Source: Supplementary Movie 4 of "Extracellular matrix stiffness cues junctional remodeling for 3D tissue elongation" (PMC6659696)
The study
The authors image whole Drosophila follicles, in which an epithelium of follicle cells encloses a lumen, and measure cell behaviour in three dimensions. They compare normal follicles with ones in which genes are depleted by RNAi or overactivated, to ask how the organ gets its shape.

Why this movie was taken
Rack1, which encodes a scaffolding protein, came from an RNAi screen in the follicle epithelium. In normal follicles, earlier work showed that the epithelial cells migrate collectively around the equatorial axis, turning the whole tissue; this movie checks that behaviour after Rack1 depletion. It shows one stage 8 Rack1-RNAi follicle, dissected and cultured ex vivo. Magenta is His2Av-mRFP (histone, marking nuclei); green is indy-GFP (follicle cell membranes). Single panel, with a printed clock running from 0 to 115 min; 24 frames, so about 5 min apart. Scale bar 10 µm. The anterior and posterior ends are not labelled, and whether each frame is a single plane or a projection is not stated.

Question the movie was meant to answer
Do the cells of a Rack1-depleted follicle move during culture, and if so, in what direction, how far and how steadily?

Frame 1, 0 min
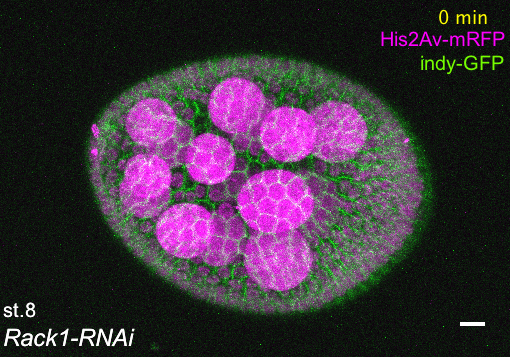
This is a Drosophila egg chamber, in which a single layer of follicle cells encloses the germline. About ten huge, bright His2Av-mRFP nuclei belong to nurse cells, made polyploid by repeated endocycles so that they can supply the oocyte. The end lacking these nuclei probably houses the oocyte and is therefore posterior. Around the germline, indy-GFP outlines small polygonal follicle cells, each with a much smaller nucleus. Some outlines lie over nurse nuclei, so the view probably combines depths.

In normal follicles, the basal side of each follicle cell crawls along the surrounding basement membrane, using actin-rich protrusions oriented around the equator. The epithelium and germline turn together, at roughly half a micrometre per minute by the later rotation stages, and rotation ends around stage 8 to 9. This motion helps align matrix fibrils, which are thought to restrain widening and favour elongation. The movie asks whether Rack1-depleted cells still migrate coherently around that axis.

At the start, the follicle is about 135 by 100 µm, rounder than stage 8 follicles usually are, which fits impaired elongation but does not identify its cause. The epithelium looks continuous, with no obvious gaps. One frame cannot reveal movement, so the nuclei and cell outlines here serve as starting landmarks.

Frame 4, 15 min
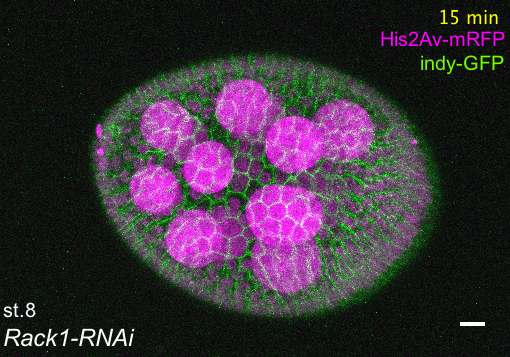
The Rack1-depleted epithelium is moving, and its cells and the germline turn together around the long axis. Between the nurse nuclei, a small cluster of follicle cells keeps its arrangement while the sheet moves across the long axis by about 7–8 µm in 15 min, or 0.5 µm/min. The adjacent largest nurse nucleus shifts the same way by about 5 µm, or 0.3 µm/min. A dim, probably deeper nucleus partly hidden behind it instead slips about 3 µm the other way, as expected if near and far parts of one turning organ are seen together. Nurse nuclei near the lateral edges move little across this axis, as expected when a curved path turns toward or away from the viewer. The bright spots near both ends show only a 2–3 µm lengthwise drift, shared by the whole follicle.

Depletion has therefore not abolished movement, and the speed is close to normal rotation. Basal crawling is the likely motor, with adhesion carrying the germline along. However, protrusions and matrix are unlabelled, so passive rolling of the follicle remains possible. Fifteen minutes cannot show whether the direction persists.

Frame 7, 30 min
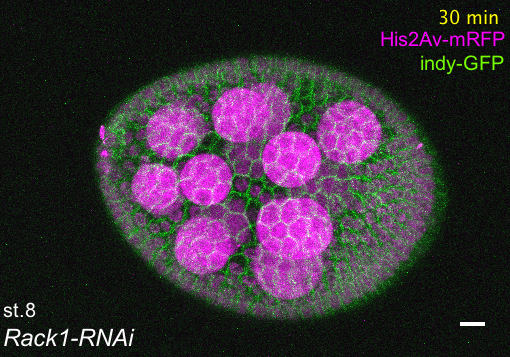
The Rack1-depleted epithelium keeps migrating the same way around the long axis, now for 30 min. Two small follicle-cell nuclei and their neighbours, exposed between the nurse nuclei, hold their arrangement and move about 8 µm across the axis in similar steps. The whole follicle drifts sideways by well under 1 µm, so this is roughly 0.5 µm/min, and migration is both coherent and steady.

The germline turns too, and in opposite senses at different depths. The larger central nurse nuclei advance about 5 µm, lagging the surface cells, as expected of nuclei nearer the rotation axis, though slippage could contribute. Two dim, probably deeper nuclei, one behind the largest nucleus and one behind its more anterior neighbour, move about 5–6 µm the other way, as the far side of a turning organ should. A second nurse nucleus emerges from behind one near the lateral edge, while another toward the presumed anterior scarcely moves, probably reflecting its depth or some germline rearrangement.

Simple rolling along the dish now looks less likely, because it should carry the whole follicle sideways much farther. Basal crawling along the matrix remains the probable motor. The follicle stays rounded; loss of motion cannot explain that shape at this stage, although earlier defects could.

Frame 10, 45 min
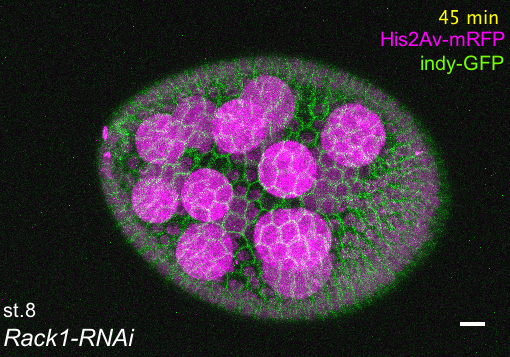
The Rack1-depleted epithelium and the germline keep turning together, with no pause or reversal through 45 min. Follicle cells exposed between the nurse nuclei keep their neighbours and cover another 8 µm or so across the long axis, in similar steps. With almost no sideways drift of the whole follicle, this is roughly 0.55 µm/min, within the normal range.

The nurse nuclei trace the rotation on all sides. At the lateral side they are moving away from, a second nucleus comes out from behind its neighbour; at the opposite side, the largest nucleus advances about 5 µm and increasingly overlaps one that has nearly stopped, as expected where the path bends into depth. Between them, a dim, probably deep nucleus goes about 6 µm the other way beneath the advancing ones. The nucleus near the presumed anterior now moves about 4 µm with the others, so germline slippage looks less necessary. The front nucleus of the separating pair also slides toward that pole, however, probably through local rearrangement or a slightly tilted axis. The follicle does not visibly elongate despite this steady rotation.

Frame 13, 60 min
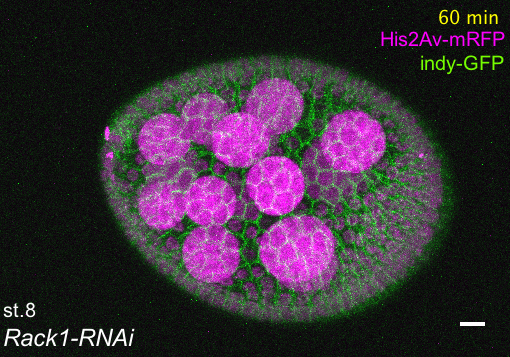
The Rack1-depleted epithelium keeps migrating in the same direction through the first hour: follicle cells exposed between the nurse nuclei hold their neighbours and cover roughly 8 µm across the long axis, about 0.5 µm/min. The direction and speed therefore still look normal, without an obvious pause.

The germline's opposing movement now reaches the lateral edge. The largest nurse nucleus advances about 4 µm, while the dimmer, probably deeper one behind it, which had been slowing at that edge, reverses by about 3 µm and becomes almost eclipsed. This is expected when material passes the edge and returns along the far side, so it supports true rotation over sideways drift. A dim nucleus nearer the middle continues its own return by about 6 µm.

The germline does not turn as a rigid block, however. The central nurse nucleus moves about 6–7 µm with the rotation but also 4–5 µm toward the presumed anterior relative to the follicle, while a more anterior one hardly moves. That fits local rearrangement of nurse cells or shifting of nuclei within them better than axis tilt alone, since the overlying follicle cells show little lengthwise movement. The follicle still does not visibly elongate.

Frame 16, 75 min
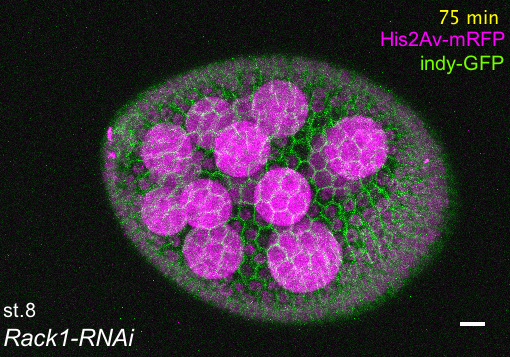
The Rack1-depleted epithelium keeps crawling in the same direction at nearly the same pace. Follicle cells exposed between the nurse nuclei keep their neighbours and cover roughly 7–8 µm across the long axis, in similar steps, or 0.5 µm/min. The follicle itself drifts only about 1 µm.

The germline continues its return path. Near the presumed oocyte, a dim, probably deeper nurse nucleus slides 2–3 µm one way while the brighter one overlapping it advances about as far the other way. On the side the cells move toward, a nurse nucleus nearer the presumed anterior now turns back by about 3 µm, so it has probably reached the edge. Behind the largest nucleus, the eclipsed one no longer shows on its leading side, and a faint crescent on the trailing side may be the same nucleus passing beneath. Near and far sides therefore move oppositely, as in whole-organ rotation.

The central nucleus advances about 4 µm and closes on the slower largest one, but its earlier anterior shift has reversed slightly. That favours local jostling of nurse nuclei over a persistent axis tilt. The follicle remains as rounded as before.

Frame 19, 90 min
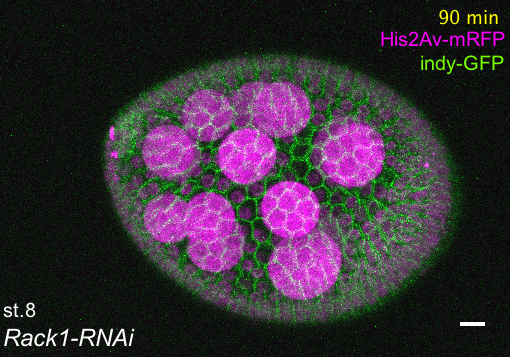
The Rack1-depleted follicle keeps rotating the same way through 90 min. Follicle cells exposed between the nurse nuclei keep their neighbours and cover roughly 6–7 µm across the long axis, or 0.4–0.5 µm/min, with no reversal and little whole-follicle drift.

The germline now turns over at both lateral sides. On the side it moves toward, one nurse nucleus reverses by about 3 µm while a shallower neighbour advances about 6 µm and covers part of it, so the first has probably rounded the edge and started back along the far side. On the opposite side, another moves 2–3 µm backward and separates from an advancing one, while a dim nucleus appears from behind its neighbour; both are probably deep nuclei approaching the edge. Near the presumed oocyte, the dim nucleus slides almost entirely behind the brighter one.

The central nucleus advances about 5 µm but also shifts roughly 3 µm posteriorly, supporting local jostling within a germline carried by the epithelium. The follicle remains rounded.

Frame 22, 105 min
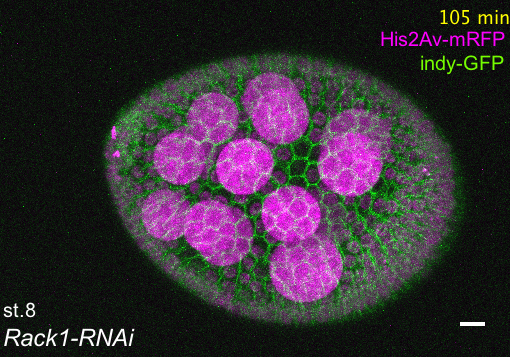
The Rack1-depleted follicle is still rotating steadily. Follicle cells exposed between the nurse nuclei keep their neighbours and travel another 7 µm or so around the organ, at 0.4–0.5 µm/min, while the poles drift little. Summing the intervals gives about 50 µm in 105 min, perhaps one-sixth of the circumference.

The germline now shows a deep nurse nucleus completing its pass: near the presumed oocyte, the nucleus that was nearly hidden reappears on the trailing side of the brighter one, which itself advances about 4 µm. On the leading side, the anterior pair now overlaps almost completely, as the shallow nucleus advances about 4 µm and the deep one returns about 2 µm beneath it. The largest nucleus barely advances, as expected near the turning edge. The central nucleus, now close behind it, also slows, to about 2 µm, although the cells above do not, so crowding or some slippage may be holding it back.

A deep nucleus on the opposite side also shifts about 4 µm posteriorly, so nurse cells or their nuclei are probably still jostling. The follicle has not visibly elongated, so present rotation alone does not correct its rounded shape over this period.

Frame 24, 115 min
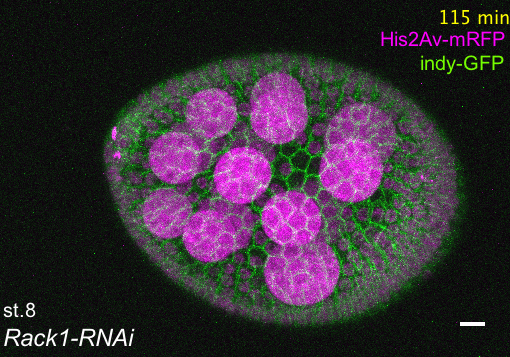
The Rack1-depleted follicle ends the movie still rotating in its original direction. Follicle cells exposed between the nurse nuclei keep their neighbours and cover about 5 µm around the organ in these 10 min, or 0.5 µm/min, bringing the total to roughly 55 µm in 115 min without a reversal or obvious pause.

The germline still turns with them. The central nurse nucleus advances only about 2 µm, but the one trailing it advances 3–4 µm, while near the presumed oocyte the dim, deep nucleus returns about 3 µm the other way and re-emerges further from behind its advancing partner. Toward the leading side, another pair that had overlapped closely is now separating, as opposite-moving near and far nuclei should.

The follicle's outline has enlarged by about 5% in both length and width since the start, so its ratio stays near 1.3: probably growth without elongation, though flattening could contribute. In this follicle, depletion therefore leaves migration persistent and coherent, so stalled rotation at stage 8 cannot explain the roundness. The defect probably lies in earlier rotation, matrix or actin organisation, or cell rearrangement, none of which this movie tests; nor does it show how completely Rack1 was depleted.

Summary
A follicle is driven by its epithelium. In other work, the basal side of each follicle cell crawls along the basement membrane, turning the whole organ and helping align matrix fibrils that are thought to restrain widening. In this Rack1-depleted follicle, turning is visible by 15 min. Follicle cells keep their neighbours while moving across the long axis at about 0.5 µm/min, close to the 0.5–0.6 µm/min reported for normal stages 6–8 [PMC5720821], with only slight slowing after about 75 min. The germline turns too: nearer nurse nuclei advance with the epithelium, while dim, probably deeper ones move the opposite way, faintly from the first 15 min and clearly by 30 min. From about 60 min nuclei also turn back at the lateral edges, as expected if the whole organ is rotating. The nurse nuclei jostle locally, so the germline is not a rigid block. Cells still move at 115 min, having covered roughly 55 µm, about one-sixth of a turn. The outline enlarges by about 5% in both length and width, so the ratio stays near 1.3: probably growth without elongation, although flattening could contribute. Crawling is the probable motor, but protrusions and matrix are unlabelled.

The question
Yes, the cells move. They travel around the long axis, all in one direction, about 55 µm in 115 min, at 0.45–0.55 µm/min without a visible reversal or pause. The follicle drifts about 11 µm lengthwise but hardly at all sideways, and near and far nuclei move oppositely, so this is rotation rather than drift or rolling along the dish. The movie answers this clearly for one follicle, though distances are approximate because the surface curves. It answers only partly whether migration is normal, because there is no control, other stages are not shown and depletion is not measured. It does not explain the roundness. Elsewhere, follicles whose rotation was stopped from stage 5 still elongated, and some that rotated stayed round [PMC5503509], so rotation and shape can be separated.

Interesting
First, the central nurse nucleus advances about 34 µm while surface follicle cells cover about 55 µm. If the two turned together, the nucleus would lie about 30 µm from the axis, some 20 µm below the surface, which is plausible. However, it slows over the last 20 min or so while the cells do not, so slippage or crowding may add to this. I am unsure which. Three-dimensional tracking would compare angular speeds, and weakening epithelium–germline adhesion would test coupling.

Second, relative to the follicle, the same nucleus shifts about 6 µm anteriorly between 30 and 60 min, then regains about 4 µm by 90 min, while the epithelium shows little lengthwise movement. I am fairly confident of the shift. It could reflect nurse cells rearranging or nuclei moving within them; a germline membrane marker in control and depleted follicles would distinguish these.

Third, a bright spot near the presumed posterior end stays put for the first 15 min but crosses about 14 µm by 115 min, whereas the anterior pair hardly moves across the axis. The posterior spot starts nearly 30 µm from the pole and may ride on rotating cells, while the anterior pair may sit near the axis or be attached to stationary matrix. Confidence is low, because their identity is unknown; polar-cell and basement-membrane markers would test it.

